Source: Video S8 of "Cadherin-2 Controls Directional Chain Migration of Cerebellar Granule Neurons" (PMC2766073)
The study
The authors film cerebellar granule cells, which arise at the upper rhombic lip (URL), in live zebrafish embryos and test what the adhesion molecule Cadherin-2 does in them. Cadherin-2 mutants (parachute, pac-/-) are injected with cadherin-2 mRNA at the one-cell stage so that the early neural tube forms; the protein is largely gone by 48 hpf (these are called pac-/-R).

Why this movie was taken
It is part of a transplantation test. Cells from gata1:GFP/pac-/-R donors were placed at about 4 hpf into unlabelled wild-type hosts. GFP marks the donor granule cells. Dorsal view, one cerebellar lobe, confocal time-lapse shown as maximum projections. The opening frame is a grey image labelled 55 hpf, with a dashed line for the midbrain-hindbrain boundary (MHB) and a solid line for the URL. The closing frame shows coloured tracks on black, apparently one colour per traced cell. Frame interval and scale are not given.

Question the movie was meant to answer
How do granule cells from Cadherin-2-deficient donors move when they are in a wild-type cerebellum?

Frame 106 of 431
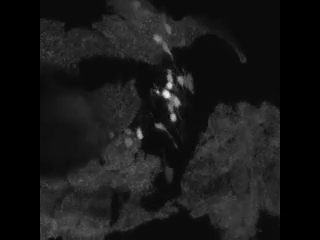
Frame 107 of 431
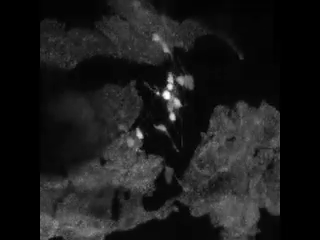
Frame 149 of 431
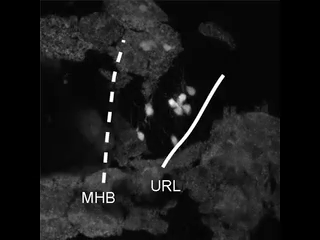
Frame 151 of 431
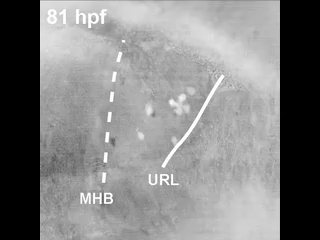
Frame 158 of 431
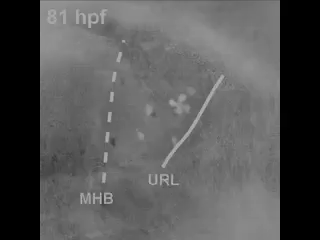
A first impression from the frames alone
Donor cells low in Cadherin-2 condense into a rosette with a shared centre. Frames: a loose elongated group becomes a compact figure of several cell bodies arranged like petals around one point, still present at 81 hpf. Established knowledge: Cadherin-2 is a main neural adhesion molecule, so tight radial packing without much of it is unexpected. Inference: residual protein or another cadherin could hold it; a host cell could sit in the centre; or wild-type neighbours could exclude weakly adhesive donors, so they cluster by sorting. Sorting would itself pull cells off the normal route and offers an alternative to a lost directional signal.

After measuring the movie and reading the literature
Four cadherin-poor neurons gather and stay together
In one film of young neurons that have lost an adhesion protein, one group of four cells drew together into a petal-like shape for about the last four hours, but the flattened film cannot show whether the cells touch or whether this is more than neurons settling down.

What cannot be tested comes first. The movie is a projection of one embryo, so contact, depth and molecules are out of reach, and the other three embryos of this condition are not supplied. My one persistence comparison with wild-type donors failed: 6 of 6 groups ended because the tracker merged neighbours.

What is seen is one group of four donor cells that becomes compact late. Their projected radius falls from 13.9 px at frame 110 to about 6.7 px at frames 141-145, with cells 8.1 px wide, and the outline becomes nearly round. Three of the four move inward; the right-hand cell hardly does. One of the four, the bright left cell, has a clear process towards the centre and its soma moves in along it. The group persists for about 20 steps, near four hours by the nominal ages, until live frames end at 145.

Several measurements weaken the word rosette. A dim, blurred donor cell already lay at the later centre, and part of the apparent shrinkage at frames 125-128 may be a track sliding onto it. The centre is bright, so no lumen or dark host cell is visible. Four other donor cells stay outside the group. An earlier tight group in this movie loosened.

Compactness alone is not unusual. Wild-type donors, with cells of the same pixel width, reach tightest-four radii of 7.4-8.1 against 7.0-7.3 here, and pack near the midbrain-hindbrain boundary. In full mutants the paper shows ectopic clusters near the rhombic lip (Figure 2N). No petal figure was seen in five other movies, three of them too dense to judge.

I therefore favour stalled cells settling beside each other, at about 0.6. Residual Cadherin-2 is unlikely: it is undetectable by blot at 72 hpf (Figure S1N), before the group forms at about 77 hpf. Another adhesion system is possible but untested. The published contact times, 36.8 min against 95.3 min, come from 120 min windows and cannot be set against four hours. Exclusion by wild-type neighbours has a precedent in ventral neural tube (PMC5055392), but cells left outside and clustering in full mutants speak against it. Sorting cannot explain the wandering tracks, which come before the group.

Figure 5 stops at 71 hpf and does not mention the group. What is left as new is small: one late gathering of four donor cells in a wild-type host. The original z-stacks of all four embryos would decide whether such cells touch and whether it repeats.

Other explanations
1) Adhesion by something other than Cadherin-2 (about 0.15). For: about 4 h together; Cadherin-2 is undetectable by Western blot at 72 hpf in pac-/-R (Figure S1N), before the group forms at about 77 hpf. Against: the paper cites cadherin-2 as the only cadherin homologue expressed in regions of GC migration; adherens junctions are 0.3 per cell in pac-/-R; contact is not shown. The mean pair contacts of 36.8 min (pac-/-R) and 95.3 min (WT) come from 120 min windows, so they neither match nor contradict 4 h. 2) Residual Cadherin-2 (about 0.03): the 72 hpf blot speaks against it, though whole-embryo extract cannot exclude traces in single cells. 3) Exclusion by wild-type neighbours (about 0.12). For: PMC5055392 says cdh2-deficient cells do not integrate in ventral neural tube because of adhesive differences. Against: 4 donor cells remain outside the group, and pac-/- cells cluster without wild-type neighbours. 4) Processes converging on one target such as a synaptic glomerulus (about 0.07): 1 of 4 petals has a clear process; no marker. 5) True polarised rosette (about 0.02): no hole, no marker. 6) Splice or frozen frames (under 0.01): larger frame jumps occur at f106-111, none in f124-144; f146-150 only repeat. A host cell in the centre is not supported; overlying GFP could hide one.

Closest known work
Nearest: PMC2766073 (opened; the source): pac-/- granule cells settle in ectopic clusters near the URL. What is left as new is only that a few pac-/-R donor cells in a wild-type host also gather late, one group in one embryo. PMC5055392 (opened): states cdh2-deficient cells do not integrate into wild-type ventral neural tube because of adhesive differences; different neurons, no petal group. PMC5766509 (opened): stalled beta-chimaerin-null mouse granule cells form ectopic clusters and recruit mossy fibres; different gene and species. PMC6277421 (opened): mouse granule-cell dendrites, background to rival 4. PMC7788919 (title and opening only): ES cells sort by adhesion in culture. No search returned a rosette of Cadherin-2-deficient granule cells.

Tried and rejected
Backward peak tracking merged T and B before f127; replaced by a check, where N is lost after f119 and not used. Persistence test against wild-type donors: inconclusive, because 6 of 6 S7 groups ended in merged tracks; several S8 groups also merged (f92, f98, f102, f122, f125), including the petal group when started at f125. Tightest-four comparison: S7 radii 6.4 (f155) and 6.9 (f165) not used, since false skin peaks inflate the peak count (18 and 21). Central lumen or dark host core: not supported, centre bright. Petal-orientation statistics not attempted with four cells.

